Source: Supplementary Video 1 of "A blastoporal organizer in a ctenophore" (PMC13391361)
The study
The authors graft pieces of gastrula tissue between embryos of the comb jelly Mnemiopsis leidyi and into embryos of the sea anemone Nematostella vectensis, use drugs against signalling pathways, and inject mRNAs to test which signals pattern the embryo.

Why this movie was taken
It documents the method for injecting mRNA into fertilized M. leidyi eggs. Eggs lie in artificial seawater on an inverted microscope and are held by gentle suction from a holding pipette. The horizontal needle is connected to an injector that can apply positive or negative pressure; about 3–5 pl is delivered per egg. An outer vitelline membrane surrounds the egg, which has its own plasma membrane. The view is a single panel that appears to be plain transmitted light, with no fluorescent marker visible; the mRNA used here is not stated. The frames carry no labels, clock or scale bar, and frame timing is not given.

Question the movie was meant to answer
How do the needle, the surrounding membrane and the egg behave during an injection, and what does the egg look like afterwards?

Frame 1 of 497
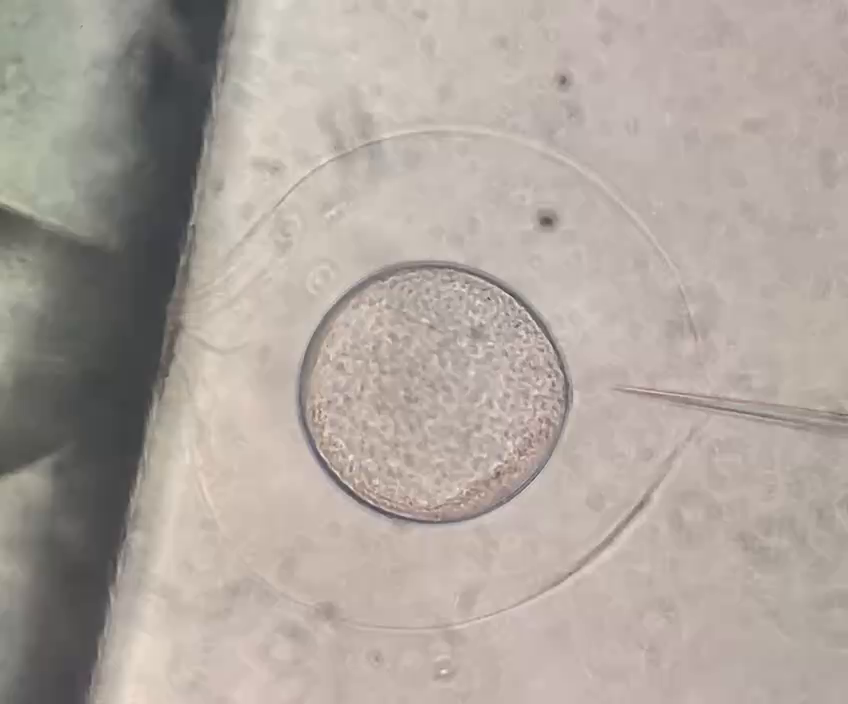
The fertilized *Mnemiopsis* egg is still a single, uncleaved cell, round and smooth-edged apart from a tiny bump on the needle-facing side, with no furrow and no sign that its plasma membrane has been breached. Ctenophore eggs generally have a thin peripheral ectoplasm of fine granular cytoplasm around an endoplasm packed with membrane-bound yolk vesicles. That fits the coarse mottled interior here and the finer granular band along the edge, which is thicker on the lower, needle-facing flank. This thickening may be cytoplasm gathered near a pronucleus, as described in *Beroe*, but no nucleus is resolved.

The vitelline membrane stands far off the egg, leaving a wide, fluid-filled perivitelline space. Suction appears to act on this envelope rather than on the cell, since it is drawn into folds at the holding pipette while the egg keeps its shape.

The needle must therefore pass two barriers, the envelope and then the plasma membrane. Its tip already lies inside the envelope's outline, short of the egg; the envelope is indistinct where the shaft crosses, so it could be pierced or merely pushed inward. Once in the cytoplasm, mRNA can be translated by the egg's own ribosomes and shared among its descendants, letting the authors test patterning signals. The immediate test is whether the egg reseals and stays intact.

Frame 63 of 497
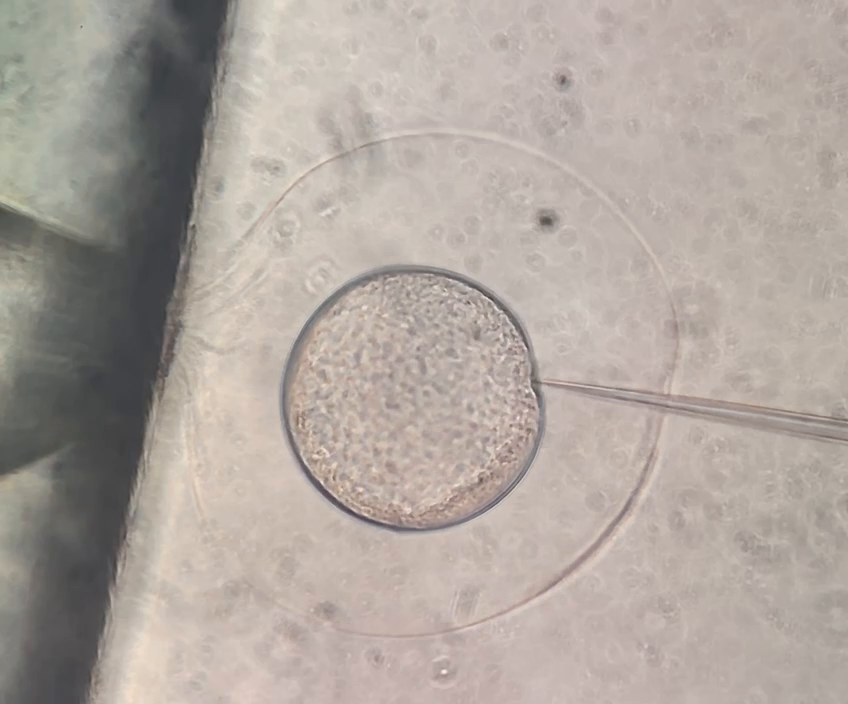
The egg's surface is now taking the load of the needle and yielding without visibly breaking. Even before contact, the egg drifts a little the same way as the advancing, upward-adjusting needle, so force already reaches it indirectly, probably through the envelope and perivitelline fluid. The tip then meets the egg, presses a small dimple into its edge, and pushes the whole cell toward the holding pipette as the needle is lowered again. The dent stays shallow because the egg is not anchored: part of the push moves the cell instead of stretching its membrane. The plasma membrane and underlying cortex probably resist as an elastic skin. The tip ends at the dimple, with no shaft or disturbed cytoplasm inside, so neither entry nor delivery is evident.

The vitelline membrane's needle-side flank has been drawn inward with the shaft, yet no funnel of it runs to the tip. This favours a membrane already pierced and dragged by friction, over one merely pushed ahead.

The granular band ends where it began, so the egg shows almost no net rotation. The tiny bump on its edge moves with the cell and lies just beside the contact site; it could be a polar body or an earlier needle mark.

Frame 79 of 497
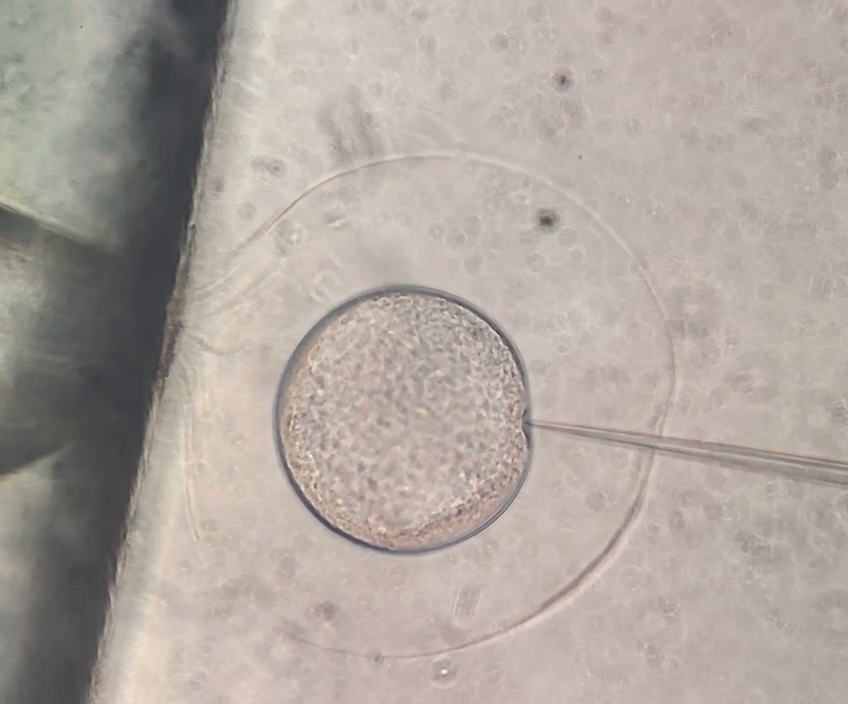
The egg is still resisting entry: its surface remains dimpled around the tip, with no shaft or displaced yolk visible inside. The needle is now moving mainly sideways rather than deeper, carrying the contact point from slightly off the egg's midline to almost exactly on it. This is probably the operator lining up the thrust, since force through the cell's centre is less likely to make the egg slip or roll.

The egg and vitelline membrane shift together by similar amounts, roughly half as far as the tip, while the envelope's folds stay pinned at the holding pipette. The envelope therefore behaves as a flexible tether. Its movement with the shaft fits a pierced membrane gripping the needle, although pushing by the shaft could look similar.

The tip outruns the egg's centre because the egg rolls: the granular cytoplasm on every side turns by about 9° in the direction the needle moves, close to the change in the contact point's position around the edge. The dimple therefore stays on nearly the same patch of cortex instead of sliding along it. The tip probably catches in its own dent, and the perivitelline fluid lets the cell turn easily.

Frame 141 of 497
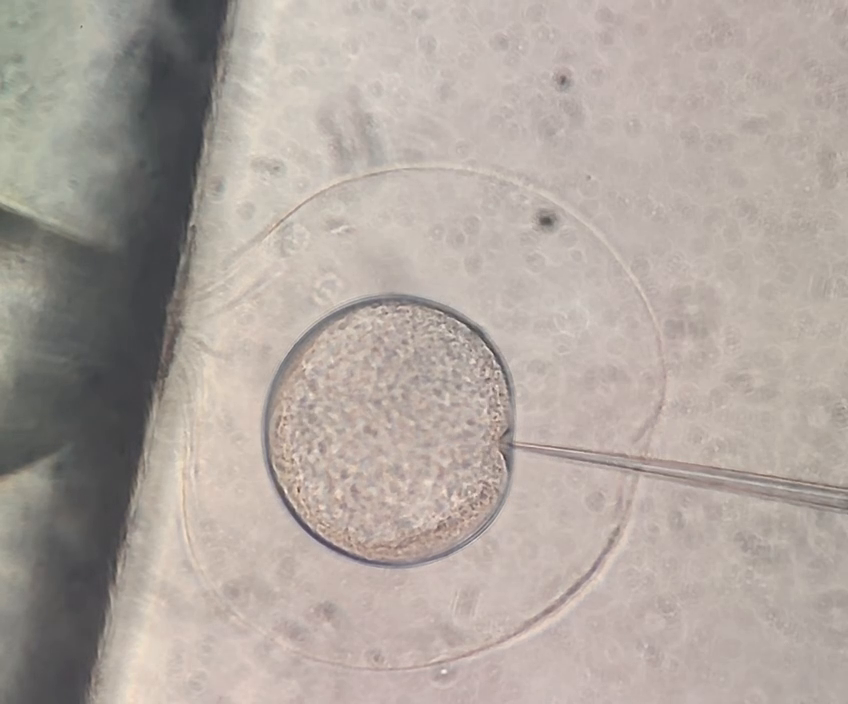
The egg surface is storing more of the needle's load as local deformation, and still holding. A quick early push deepens the dimple into a small notch and flattens the needle-side face beside it. The same push rolls the egg about 5° further and shortens it by a few per cent along the needle's axis while it widens slightly across, so the load already reaches the whole cell. The shape then barely changes for most of the interval, until a slight further advance at the end. The plasma membrane and cortex are therefore bearing a sustained load without obvious tearing or yielding. Membrane reserve, such as microvilli or folds, probably helps, though none is resolved here.

The egg is also pushed toward the holding pipette, but less far than the tip travels, so more of the push now goes into bending its surface. The needle now points closer to the egg's centre and the egg stops rolling, so further force should go into penetration.

The vitelline membrane is kinked inward where the shaft crosses it, suggesting a tight grip at a puncture. No shaft or disturbed yolk appears inside the egg, so entry and mRNA delivery remain undemonstrated.

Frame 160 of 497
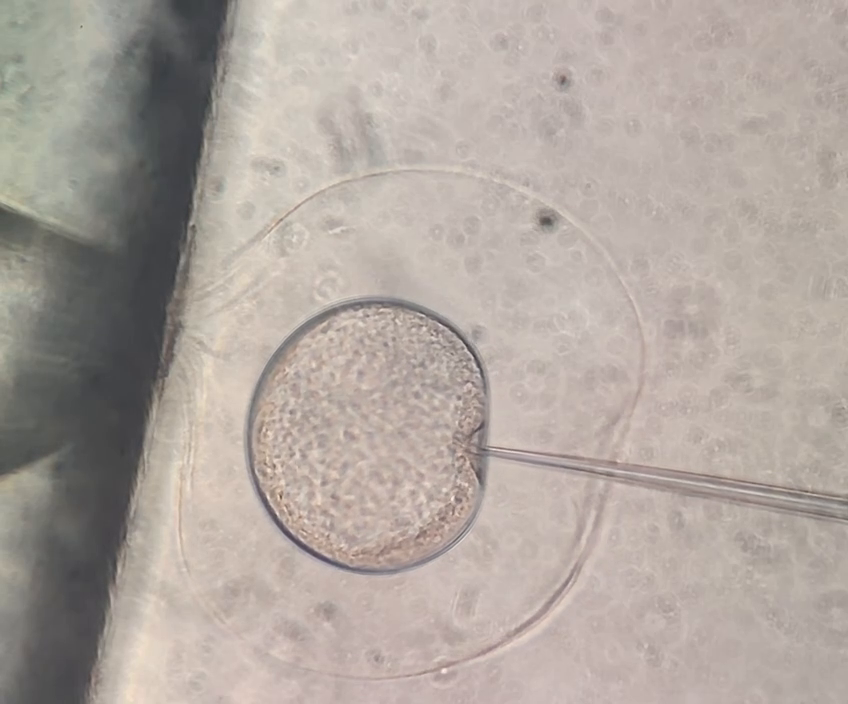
The egg surface is now folding inward around the needle rather than giving way. The shallow notch has become a conical pit, with dark creases converging on its base and the granular peripheral cytoplasm carried in along its walls. The cortex and its cytoplasm therefore move together, as if the needle is pushing on a tough, stretchable layer. Most of this happens in the first half of the interval; the pit then holds nearly still before deepening slightly.

The egg still slides toward the holding pipette, but it also shortens a little along the needle's axis while barely widening across it, so the whole cell is now being mildly compressed. Resistance probably comes from fluid drag and the tethered envelope, whose needle-side flank moves in much further than its far side.

The needle enters the egg's outline, but this does not prove it has crossed the plasma membrane. The pit remains open and no shaft, clear droplet or leaking yolk is visible beyond its base, so this is most likely still invagination before breakthrough.

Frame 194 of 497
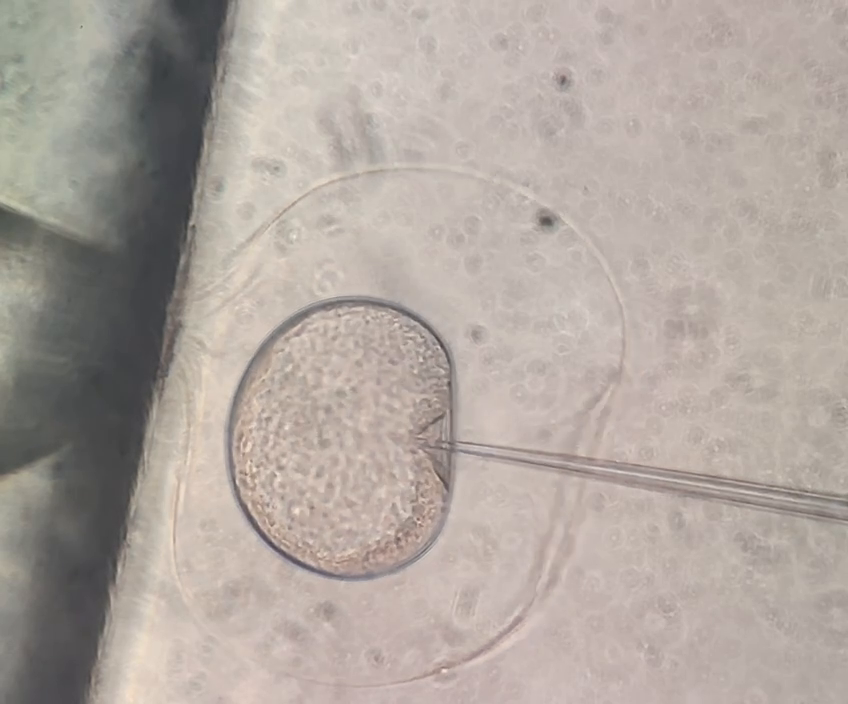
The egg is still storing the push as deformation, and the deformation now involves the whole cell. After a small early advance and a long near-standstill, a quick thrust at the end deepens the pit and flattens most of the needle-facing side. The far side shifts less than the near side, so the egg shortens along the needle's axis. It also now widens slightly across that axis, as expected if incompressible cytoplasm is displaced sideways under an intact surface.

Sharp creases fan from the tip to the pit's rim, suggesting that tension in the cortex is spreading from the contact point. The straight edge across the pit's mouth is probably its rim seen from the side, which would place the visible shaft in an open pocket, outside the cytoplasm.

The vitelline membrane's needle-side flank is pulled further in, and its folds double near the shaft. With no shaft, droplet or leaking yolk beyond the pit's apex, breakthrough and delivery remain undemonstrated.

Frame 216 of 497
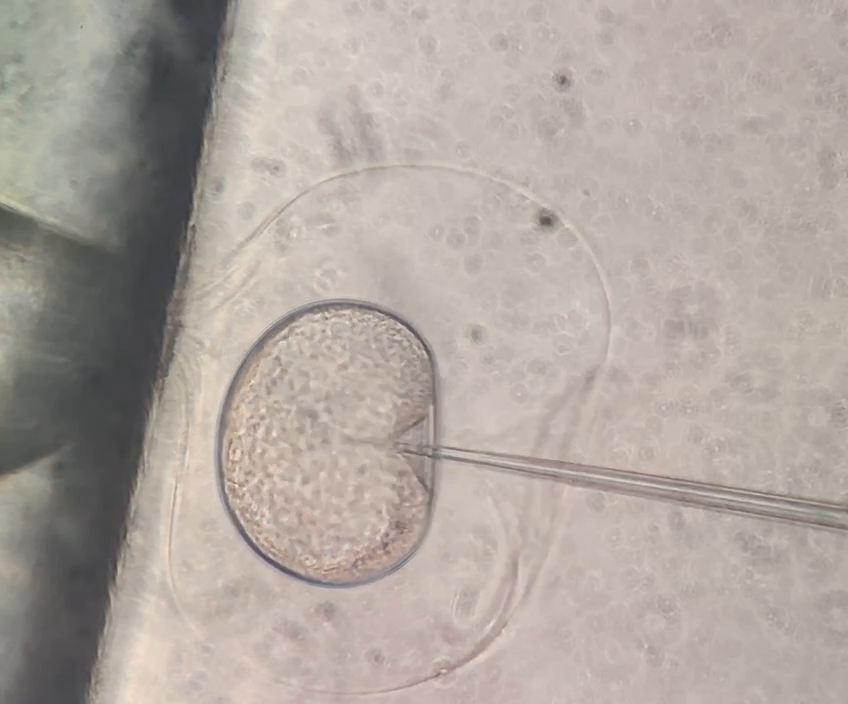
The needle has now reached past the base of the pit into the yolky interior. A thin, faint line appears ahead of the apex early in the interval, during a modest advance, and persists along the needle's axis toward the egg's centre. This is the first sign of the fine tip deep within the egg's outline, and it suggests that the surface may have been punctured.

Breakthrough is still not certain. The pit does not spring back: it stays creased through a near-standstill, then deepens slightly with a final push, while the egg shortens a little more along the needle's axis. Either the plasma membrane has opened but the cortex grips the shaft, or a narrow sleeve of intact membrane is being drawn in around the tip. Sudden relaxation of the pit would favour puncture.

The vitelline membrane's needle-side folds are dragged closer to the egg, as expected if it still clings to the shaft. No clear droplet or yolk leak appears, so mRNA delivery is undemonstrated.

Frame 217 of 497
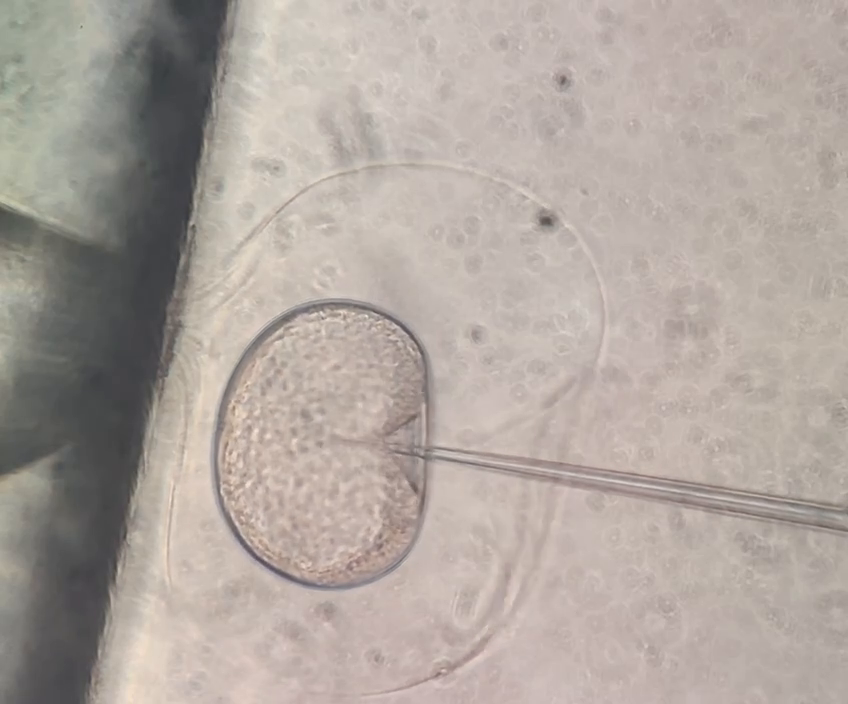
The egg is taking a quick new thrust, and its surface still moves with the needle instead of springing back. Within one frame step the pit's base moves inward more than its rim, and the rim more than the egg's far side. The pit therefore deepens while the cell shortens along the needle's axis, with at most a slight widening across it, and the granular peripheral cytoplasm is carried in along the walls.

The faint line ahead of the pit advances with the base and stays about the same length. The tip is therefore not sliding freely through a hole: either the cortex grips it at a puncture, or an intact sleeve of membrane is moving with it. The lack of recoil leaves breakthrough unproven.

The vitelline membrane now sends a faint fold obliquely from its needle-side flank toward the pit. It probably clings to the shaft close to the egg, which weakens the earlier argument that the lack of a funnel meant it was pierced. No droplet or yolk leak shows delivery.

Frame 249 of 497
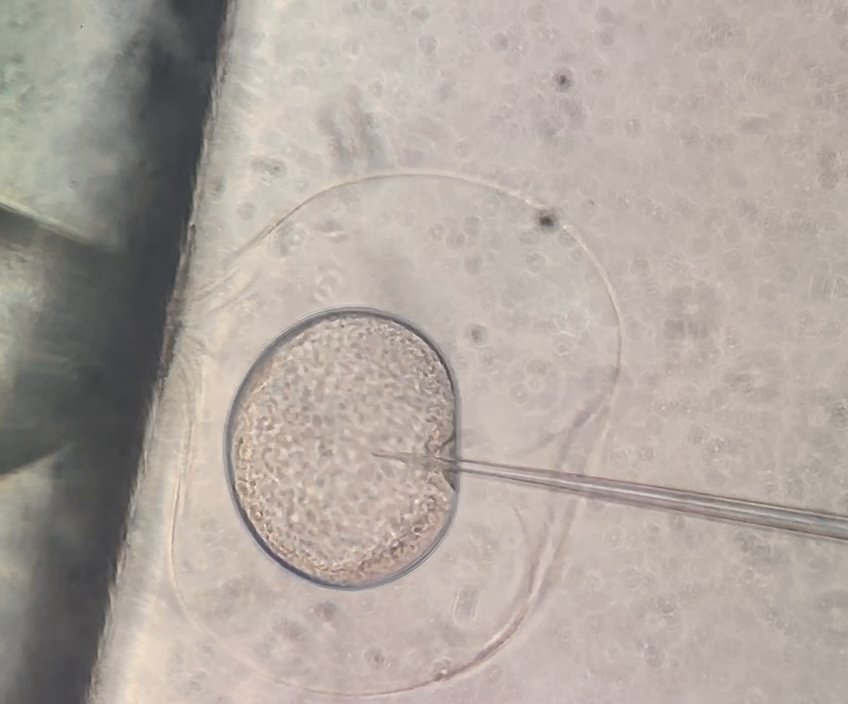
The egg is releasing its stored deformation, and the way it does so makes a puncture more likely. After a brief further push inward, the pit's base slides back along the needle while the tip barely moves, so more fine shaft lies beyond the base. An intact sleeve of membrane could still be stretching, but a breached plasma membrane slipping back over the shaft is simpler.

Slow withdrawal follows, fastest at the end. The pit shrinks to a small creased notch, and the egg lengthens along the needle's axis and narrows slightly across it, becoming rounder. The near-complete shape recovery suggests elastic tension in the cortex, not lasting collapse, though the still-flattened near side may reflect residual grip or slow viscous recovery.

The egg and the vitelline membrane's needle-side flank follow the shaft outward, consistent with friction at both crossings. The tip remains inside the egg's outline. No yolk leaks, and no droplet reveals mRNA delivery, although a few picolitres of clear fluid could go unseen among the yolk.

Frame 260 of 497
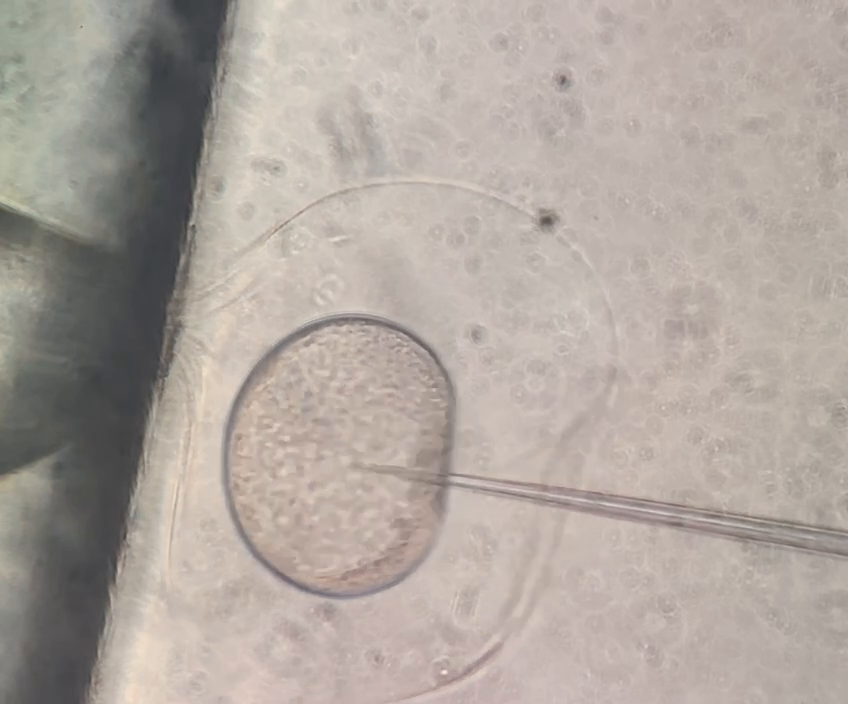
The egg relaxes slightly further, then is loaded again by a new thrust. For most of the interval, it drifts back with the shaft in a small outward move and then sits nearly still. The notch and its creases persist and the tip keeps about the same depth, so the cortex and needle move as one, held either by friction at a puncture or by a sleeve of intact membrane.

The thrust at the end drives the tip deeper. The near side yields more than the far side, flattening the egg along the needle's axis, while the vitelline membrane's needle-side flank is dragged inward too. The tip moves further than the egg's near edge, but motion blur hides the pit's base, so fresh slippage through a hole cannot be told from renewed infolding.

This return of load without free sliding tempers the previous note's case for puncture. The outline remains continuous and no yolk leak is evident, though blur could mask a small leak or droplet.

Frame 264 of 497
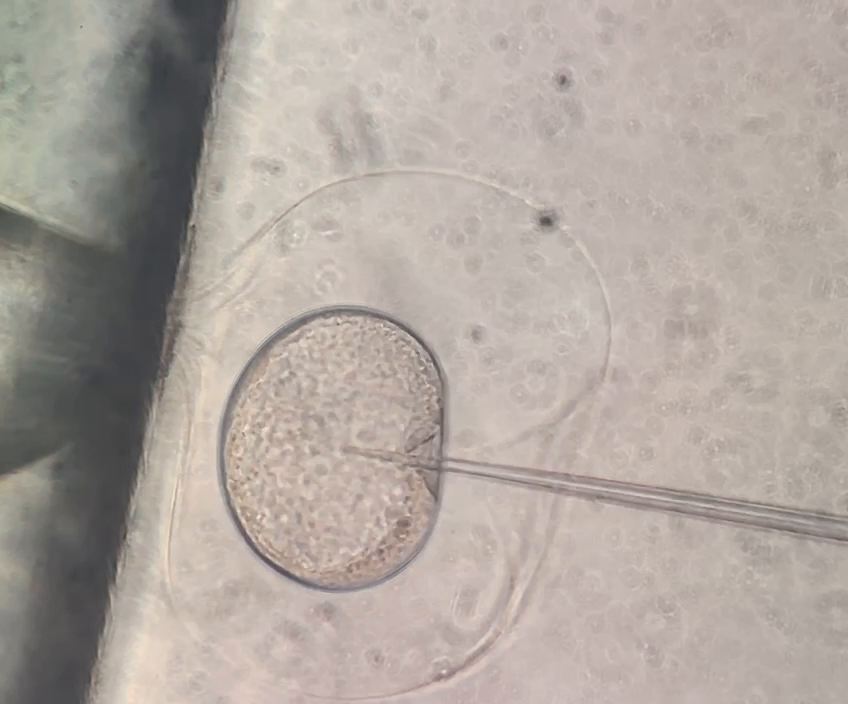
The egg takes one quick jab and then partly recoils, and the tip now slides more freely than the surface moves. The thrust first carries pit and tip inward together, reopening the conical pocket. At its deepest, the pit's base barely advances while the faint tip line runs well past the egg's centre, then retracts further than the base as the needle backs out. A punctured plasma membrane sliding along the shaft explains this most simply, which tempers the previous note's doubt. A stretching sleeve of membrane, or a motion trail lengthening the line, is still possible.

The egg shortens along the needle and widens very slightly, then reverses both as the needle eases back, consistent with elastic cortex around displaced cytoplasm. Recovery is incomplete: a creased pit and flattened face remain, probably because the cortex still grips the shaft. The operator may be jabbing to force penetration.

The vitelline membrane's needle-side flank follows the shaft in and partly back. No leaking yolk or clear droplet is visible, so mRNA delivery remains undemonstrated.

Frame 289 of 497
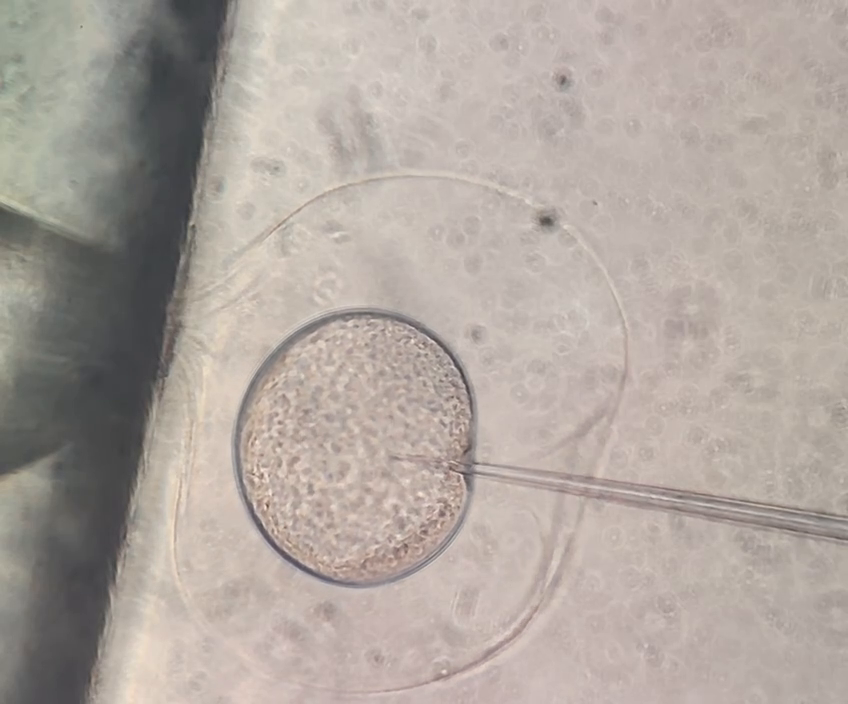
The egg is regaining its shape as the needle backs out. The outward pull comes mostly as one quick step early on, followed by a slow creep that speeds up slightly at the end. The pit shrinks from a creased pocket to a small notch, and the egg lengthens along the needle's axis while narrowing slightly across it. This fits an elastic cortex pulling displaced cytoplasm back, and implies no lasting collapse.

The pit's base retreats nearly as far as the tip, leaving a similar length of fine shaft beyond it. The earlier slippage has given way to grip, probably friction where the cortex closes around the shaft. The tip still lies deep in the yolk although most surrounding infolding has relaxed. That favours puncture, but a narrow sleeve of intact membrane remains possible.

The vitelline membrane's needle-side flank also follows the shaft outward, and its folds open away from the egg. No leaking yolk or clear droplet appears, so delivery remains undemonstrated.

